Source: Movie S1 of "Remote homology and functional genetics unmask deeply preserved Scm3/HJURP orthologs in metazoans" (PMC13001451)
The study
CENPA is the histone H3 variant found at centromeres, and in human cells the chaperone HJURP deposits it there. The authors search animal genomes for HJURP-like proteins and test candidates in zebrafish and C. elegans.

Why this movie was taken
It follows a candidate zebrafish HJURP in living embryos. One-cell embryos without a transgene were injected with mRNAs (100 pg each) for GFP-tagged zebrafish CENPA, used to mark centromeres, and the mCherry-tagged candidate. Three labelled panels show the same field: merge (left; GFP-CENPA green, mCherry-HJURP magenta), GFP-CENPA alone (middle, grey) and mCherry-HJURP alone (right, grey). By the methods, embryos were mounted at 6 h post-fertilization and confocal stacks (1 µm steps) were taken every 6 min for 5 h at 28°C. It is not stated whether the movie shows a projection or the whole series. No clock or scale bar is visible in the frames seen.

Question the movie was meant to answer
Where is the tagged candidate relative to CENPA in embryonic cells, and does this change over time?

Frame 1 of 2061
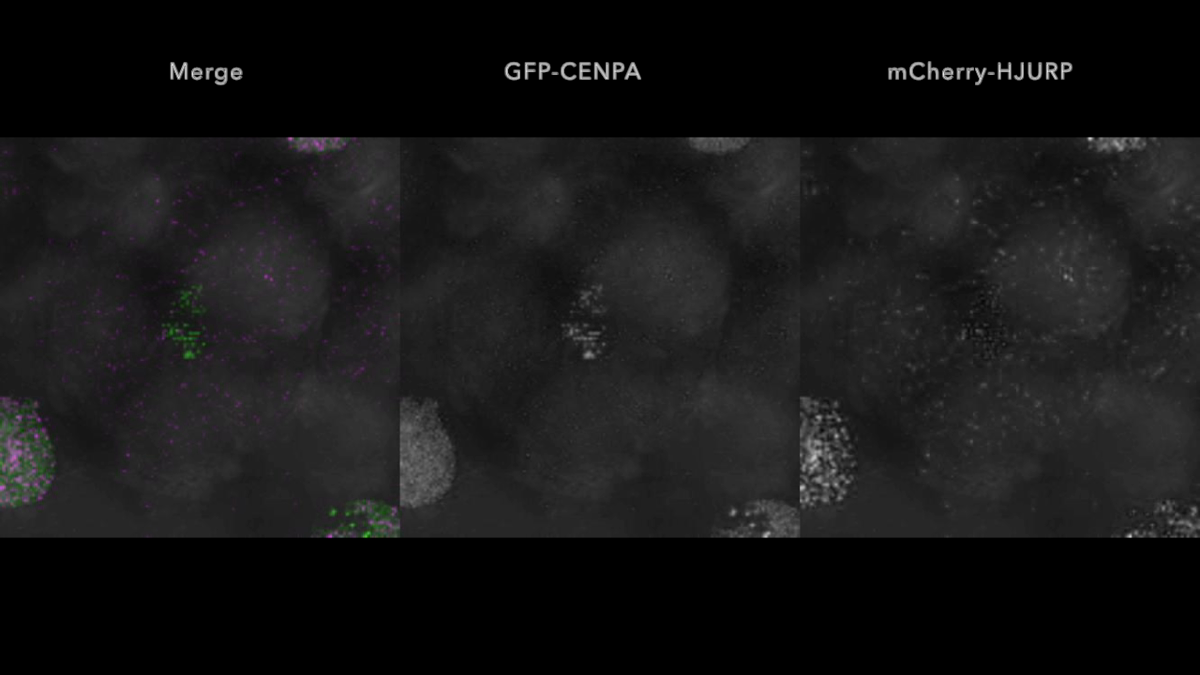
Cells of a gastrula-stage zebrafish embryo are building two injected proteins: GFP-CENPA, the histone variant that marks centromeres, and the mCherry-tagged candidate HJURP. In human cells, HJURP binds new CENPA with histone H4 and loads it at centromeres, mainly in early G1, making up for the dilution of CENPA when DNA replicates. The movie asks whether the zebrafish candidate meets CENPA at centromeres, and at which cell-cycle stage.

The cells are out of step. The central cell is probably in mitosis, because its GFP-CENPA forms a compact group of foci with almost no nuclear haze around it, as expected for the centromeres of condensed chromosomes. HJURP is not enriched on these foci; only faint specks lie scattered through the surrounding area, perhaps cytoplasmic HJURP or background.

The nuclei at the edges of the field look like interphase. They hold both proteins, with HJURP concentrated and granular. In the lower-left nucleus GFP-CENPA is mostly diffuse, perhaps a large unincorporated pool from the injected mRNA, whereas the bottom nucleus also shows distinct CENPA foci. HJURP thus seems nuclear in interphase and off mitotic centromeres, but one frame cannot show that a single cell switches between these states, nor that HJURP deposits CENPA.

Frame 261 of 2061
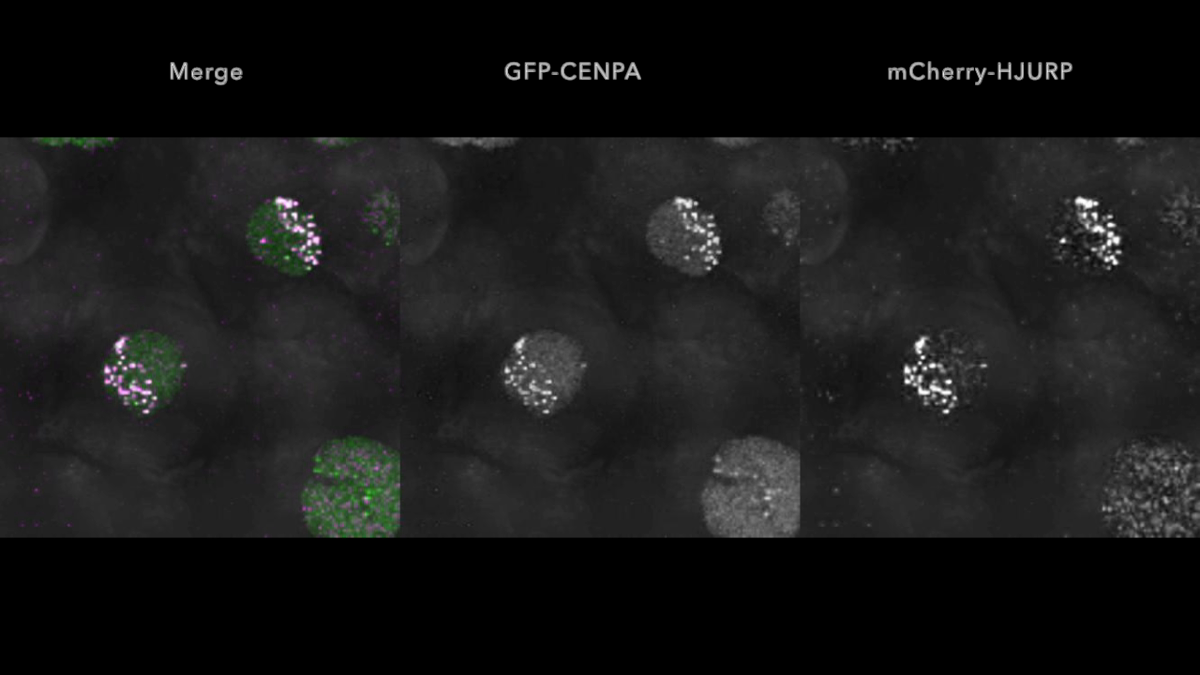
The central cell finishes mitosis, and HJURP gathers on its daughters' centromeres just as their nuclei re-form, so the state switch I could only infer before now shows within one lineage. The CENPA foci split into two sets that move apart as anaphase arcs, still with almost no HJURP enrichment. At the very next time point HJURP sits on most foci in both daughters, while diffuse CENPA has only begun to refill the nuclei. HJURP then builds up over about four more time points as the nuclei round up and enlarge.

This matches early G1, when human HJURP loads CENPA. Cdk phosphorylation keeps human HJURP off centromeres (PMC6731319), so falling Cdk activity at mitotic exit probably explains the timing. The CENPA foci also brighten over the same time points, consistent with new deposition but not proof of it, while the diffuse haze suggests re-imported free CENPA. In both daughters the centromeres lie on the sides facing away from each other, a Rabl arrangement left by centromere-led anaphase.

The HJURP-rich lower-left nucleus breaks down, leaving a compact row of CENPA foci without clear HJURP enrichment before it is lost from view, so a second cell probably enters mitosis. The large lower-right nucleus keeps HJURP dispersed, so being in interphase alone is not enough for centromeric enrichment.

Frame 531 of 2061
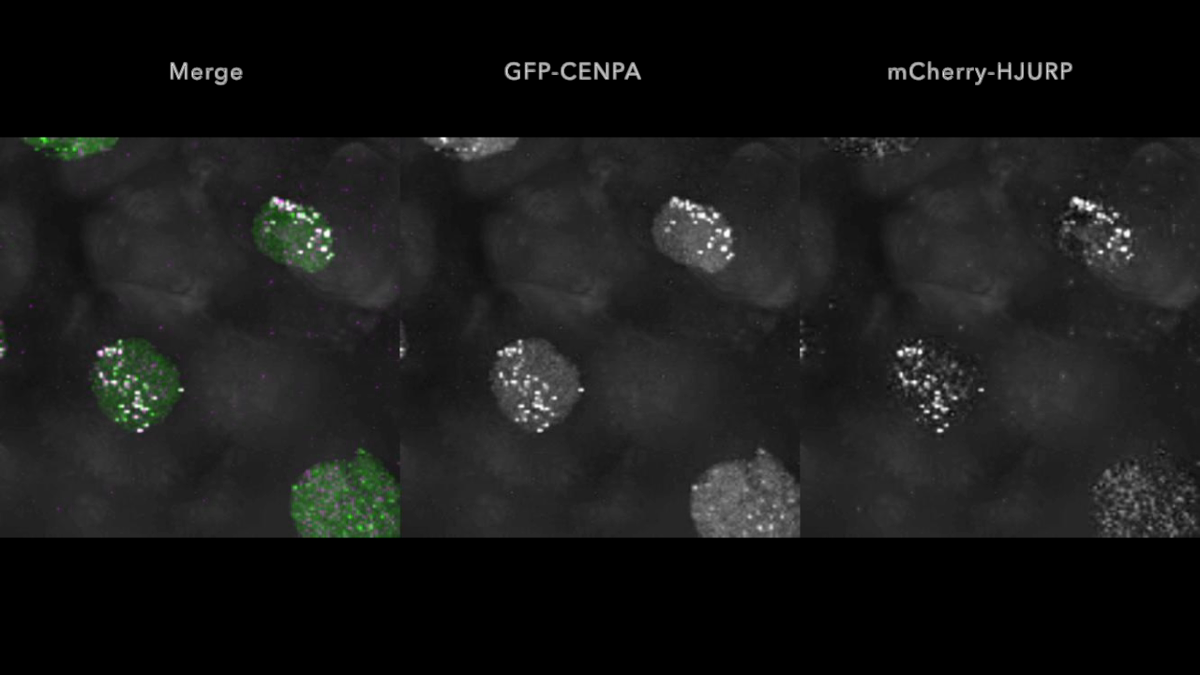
HJURP stays on the centromeres of both daughter nuclei throughout this interval, so its binding is a sustained interphase state rather than a brief pulse at mitotic exit. Nine new time points are shown, about 54 min at the stated 6-min interval.

The balance is shifting, though. HJURP enrichment on the foci holds near its peak at first and then falls by about 30% in both daughters alike, while CENPA enrichment holds or rises slightly, so the shared foci turn from HJURP-rich to more evenly matched. CENPA foci stop brightening at about the time HJURP starts to fall. HJURP may be starting to leave as CENPA is retained, as expected of a chaperone that hands over its cargo, but bleaching or continued CENPA synthesis could also shift the ratio.

The lower daughter's nucleus enlarges by about a fifth in cross-section and its centromeres spread over more of it, probably as chromatin decondenses and the Rabl arrangement loosens, although nuclear rotation could contribute. The upper daughter stays more polarised.

The lower-right nucleus and another that drifts briefly beside the upper daughter keep HJURP dispersed, again suggesting that only part of interphase permits centromeric enrichment.

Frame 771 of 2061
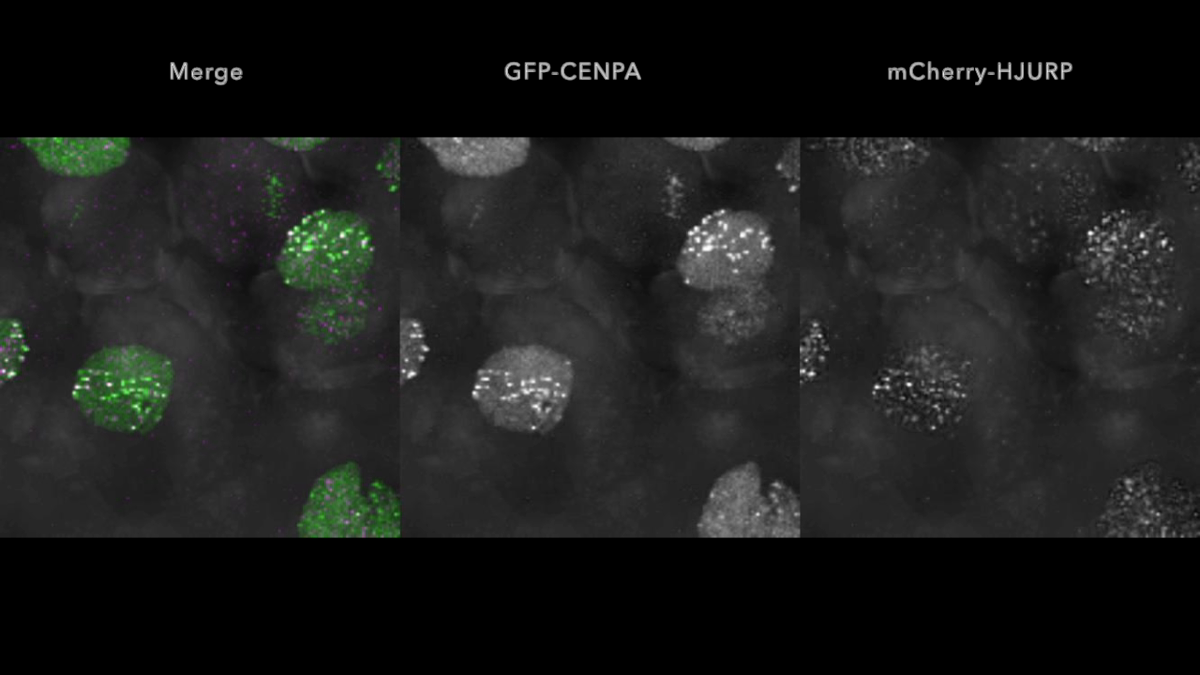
HJURP is leaving the centromeres of both daughters while CENPA stays, so the HJURP association is temporary within a single interphase. HJURP enrichment on the foci falls by about half in both daughters, nearly in step as expected of sisters born together, whereas CENPA enrichment falls by less than a tenth. The dispersed nuclear HJURP does not rise to match, so the released protein is probably exported, degraded or bleached rather than simply spread through the nucleus. The lower-right nucleus also loses about a quarter of its HJURP signal, so bleaching or mRNA decay contributes. They are unlikely to explain all of it, because a nucleus at the left edge still has strongly shared foci.

CENPA's persistence fits a chaperone releasing stably incorporated cargo, though deposition itself is not shown. The upper nucleus also enlarges.

Next to the upper daughter another cell goes through mitosis. Its nucleus, with HJURP dispersed, is in view once and then disappears, leaving scattered CENPA specks where it lay. At the last time point two narrow CENPA bands lie on opposite sides of that place, about as far apart as the first cell's separating sets. They are probably its anaphase chromosomes, and HJURP is again little enriched on them.

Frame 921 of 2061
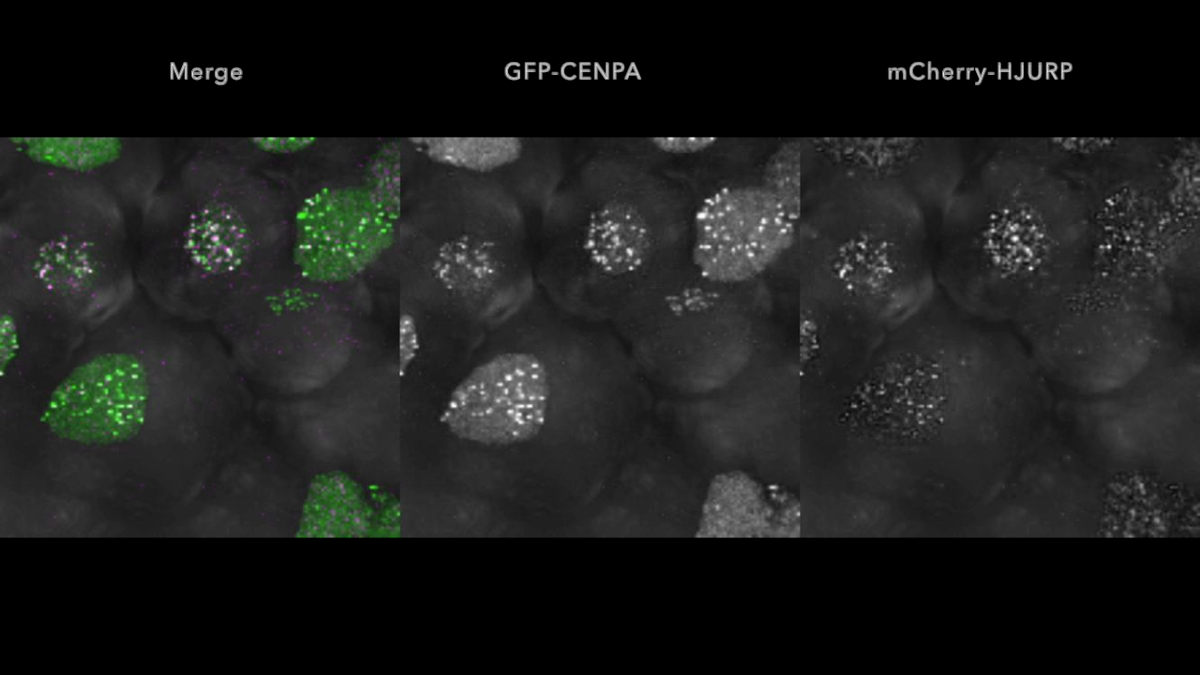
HJURP repeats its loading-phase behaviour in both products of the second division, so centromere binding at mitotic exit is not peculiar to the first lineage. The two CENPA bands I read as anaphase sets, one next to the upper daughter and one farther left, have little HJURP at first and carry it on most foci within two time points, about 12 min. The nearly simultaneous gain supports their being sisters. The set next to the upper daughter becomes a small rounded nucleus with most centromeres sharing both proteins, while the left one is only partly in view. Because the parent nucleus had dispersed HJURP, this lineage has probably gone from dispersed, through mitosis without enrichment, to centromeric HJURP.

The older daughters continue the opposite trend: HJURP enrichment on their foci falls to about a fifth of its peak while CENPA foci persist. Bright HJURP in neighbouring young nuclei argues again that cell-cycle stage, not bleaching alone, sets this difference.

Below the upper daughter, a nucleus with dispersed HJURP disappears, a rounded cell outline becomes visible, and a compact CENPA band later appears there without HJURP enrichment. That cell has probably entered mitosis, suggesting that HJURP stays off centromeres from later interphase into mitosis, although movement through focus could contribute.

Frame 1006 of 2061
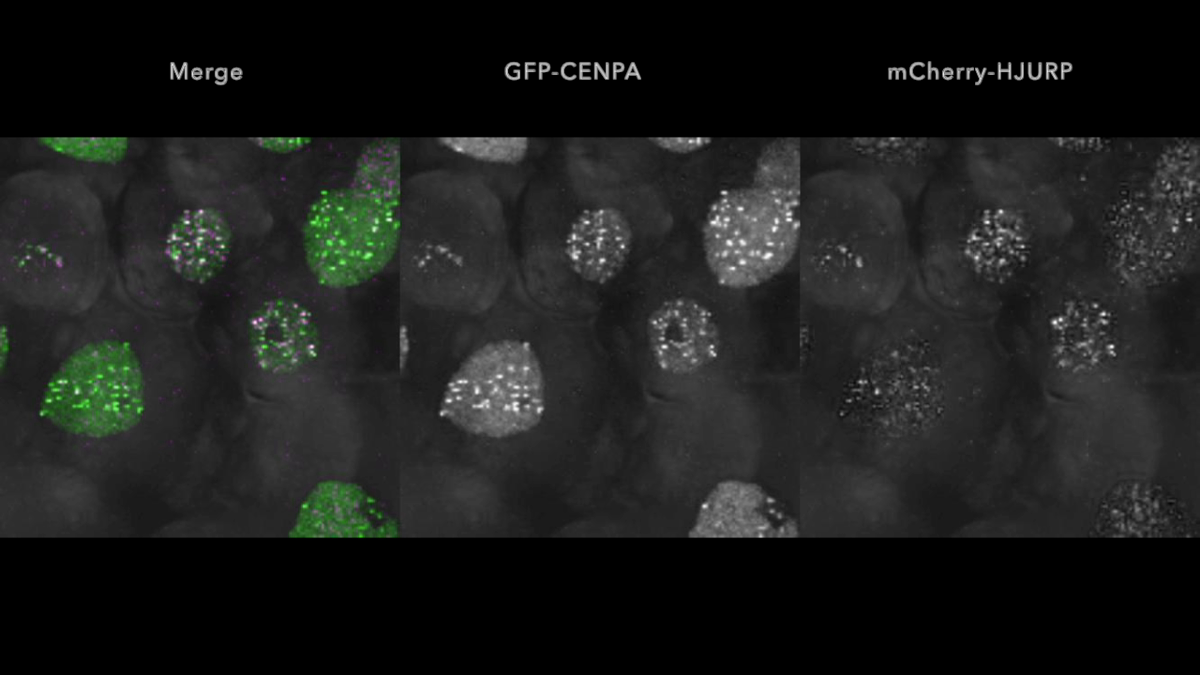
The cell below the upper daughter leaves mitosis and loads HJURP onto its centromeres, supporting my reading that its compact CENPA band was mitotic. The band first broadens with only weak HJURP, then becomes a rounded nucleus in which many CENPA foci carry HJURP. Only two new time points are shown, so the switch takes about 12 min at the 6-min interval. This cell therefore probably went from dispersed HJURP, through mitosis without enrichment, to centromeric HJURP, although its anaphase split and sister were not seen.

The new nucleus has a round gap lacking both proteins, perhaps a forming nucleolus or the hole of a ring-shaped telophase chromosome mass. Its slightly older neighbour keeps nearly all its centromeric HJURP, with little change in diffuse CENPA, so it is still in the binding phase. The older daughters retain CENPA foci with little HJURP on them.

The young nucleus farther left shrinks to a few foci still sharing HJURP, more likely leaving the focal plane than re-entering mitosis.

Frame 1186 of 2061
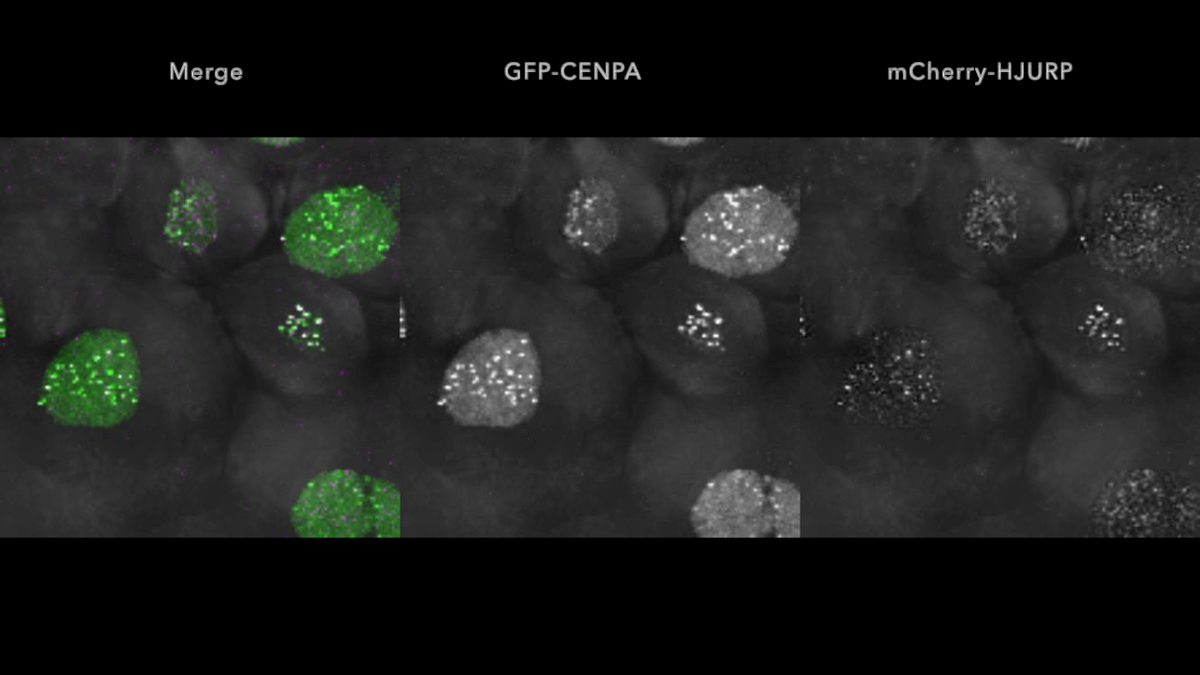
The two youngest nuclei now differ, as expected if HJURP binding follows each cell's own progress through interphase. In the slightly older one, HJURP enrichment on the foci falls by about 60% and the signal becomes granular, while CENPA enrichment falls by less than a fifth. This is the release seen in the first daughters: partial loss from focus would have dimmed both proteins alike, and bleaching would have dimmed the newer neighbour too. The CENPA foci gather along one side in a Rabl-like arrangement. This lineage has therefore probably passed from dispersed HJURP through mitosis, loading and release, with release under way about an hour after loading.

The newest nucleus keeps HJURP on its centromeres, but they reduce to a tight group of bright foci with little surrounding haze. Renewed mitosis would be surprisingly early, and mitotic centromeres here have lacked HJURP; more likely the optical section now catches only the centromere-rich side of the nucleus. Centromere clustering is also possible.

The nucleus farther left briefly regains many shared foci before vanishing, supporting movement through focus rather than mitosis. The original daughters retain bright CENPA with little HJURP left on the foci, so CENPA persists without matching HJURP enrichment.

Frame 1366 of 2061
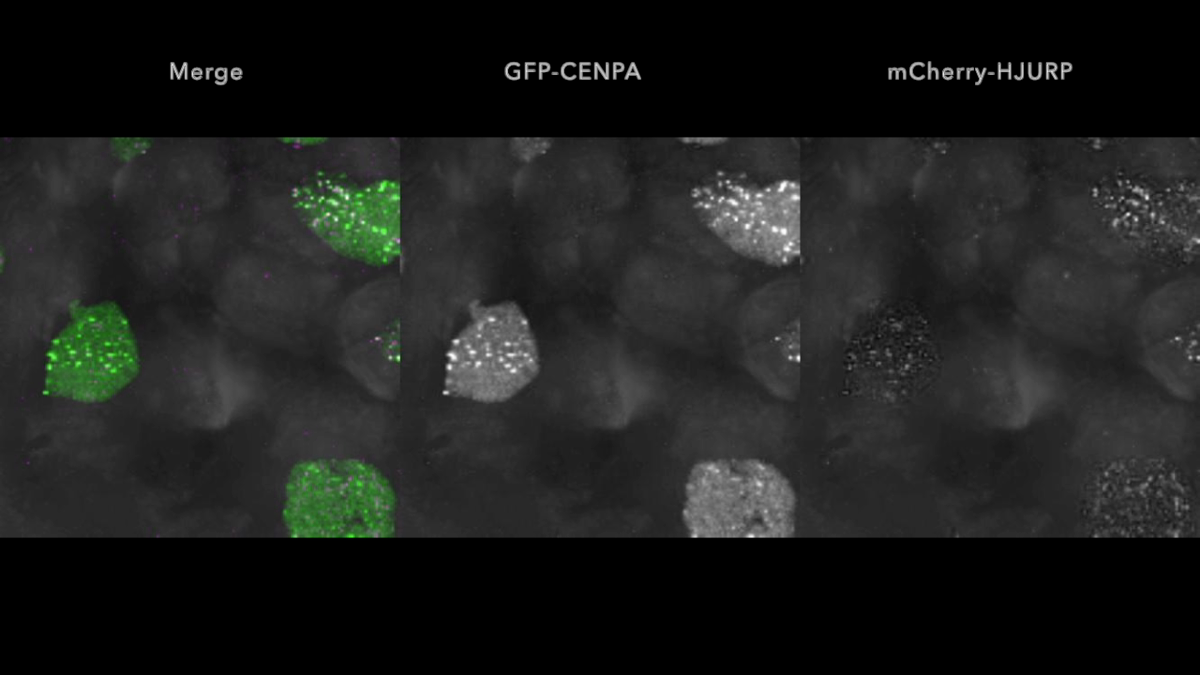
The cells rearrange in depth, and both young nuclei leave the imaged volume. Each shrinks to a few foci as CENPA and HJURP dim together, the newest first, so its tight cluster last time was probably a partial view rather than centromere clustering and its release is never seen. The older one does show release before it goes: HJURP stays low on its foci while CENPA enrichment there is still unchanged, and only then do both fade.

Near the upper daughter, a loose group of CENPA foci with little diffuse CENPA comes into view clear of that nucleus, first with weak HJURP. HJURP then brightens on most of its foci as the group slides over the upper daughter's edge. This is a separate nucleus, probably in early G1, and not renewed HJURP binding in part of the upper daughter, whose own foci stay CENPA-dominated. A further nucleus entering at the right edge also shares foci.

The lower daughter keeps bright CENPA foci while its HJURP falls towards the level of its surroundings, showing no second loading phase. Diffuse CENPA keeps accumulating there, so abundant free CENPA alone does not bring HJURP back. Its nucleus turns angular with a small protrusion, perhaps deformed by crowding.

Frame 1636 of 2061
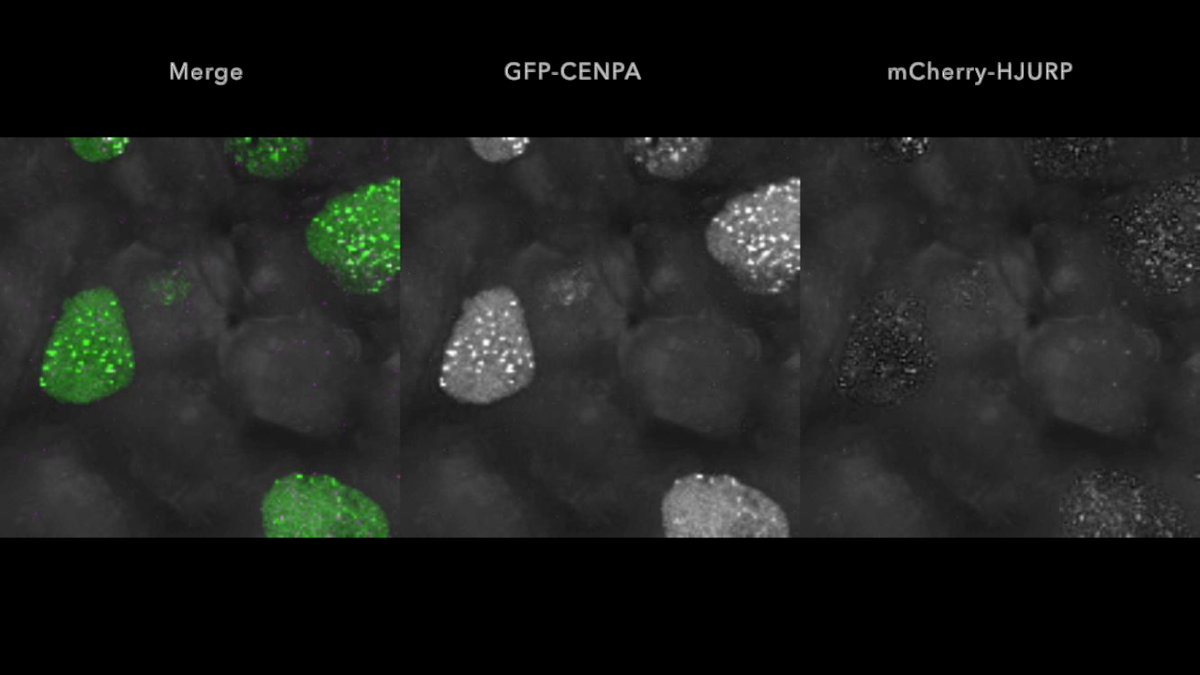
The young nucleus that slid over the upper daughter passes across it and begins to emerge on the opposite side, and it starts to lose HJURP on the way. Its foci share both proteins strongly at first; as they come to form a bulge along the upper daughter's lower side, CENPA stays bright and HJURP weakens. Nine time points are shown, about 54 min, so this resembles the release seen in the first daughters, although the overlap makes it uncertain which foci belong to which nucleus. A nucleus at the top edge still shares foci, again arguing against bleaching alone.

In a rounded cell to the right of the lower daughter, a few CENPA foci appear, vanish, and are followed by a compact bar with little HJURP, which also vanishes. The bar could be a metaphase plate seen edge-on, consistent with HJURP being off mitotic centromeres. It is less than half as long as the other mitotic CENPA sets here, so at most part of a plate is in view.

The lower daughter retains bright CENPA foci, and its average nuclear HJURP is no longer above its surroundings, with no second loading. Its protrusion has smoothed away, so that deformation was transient.

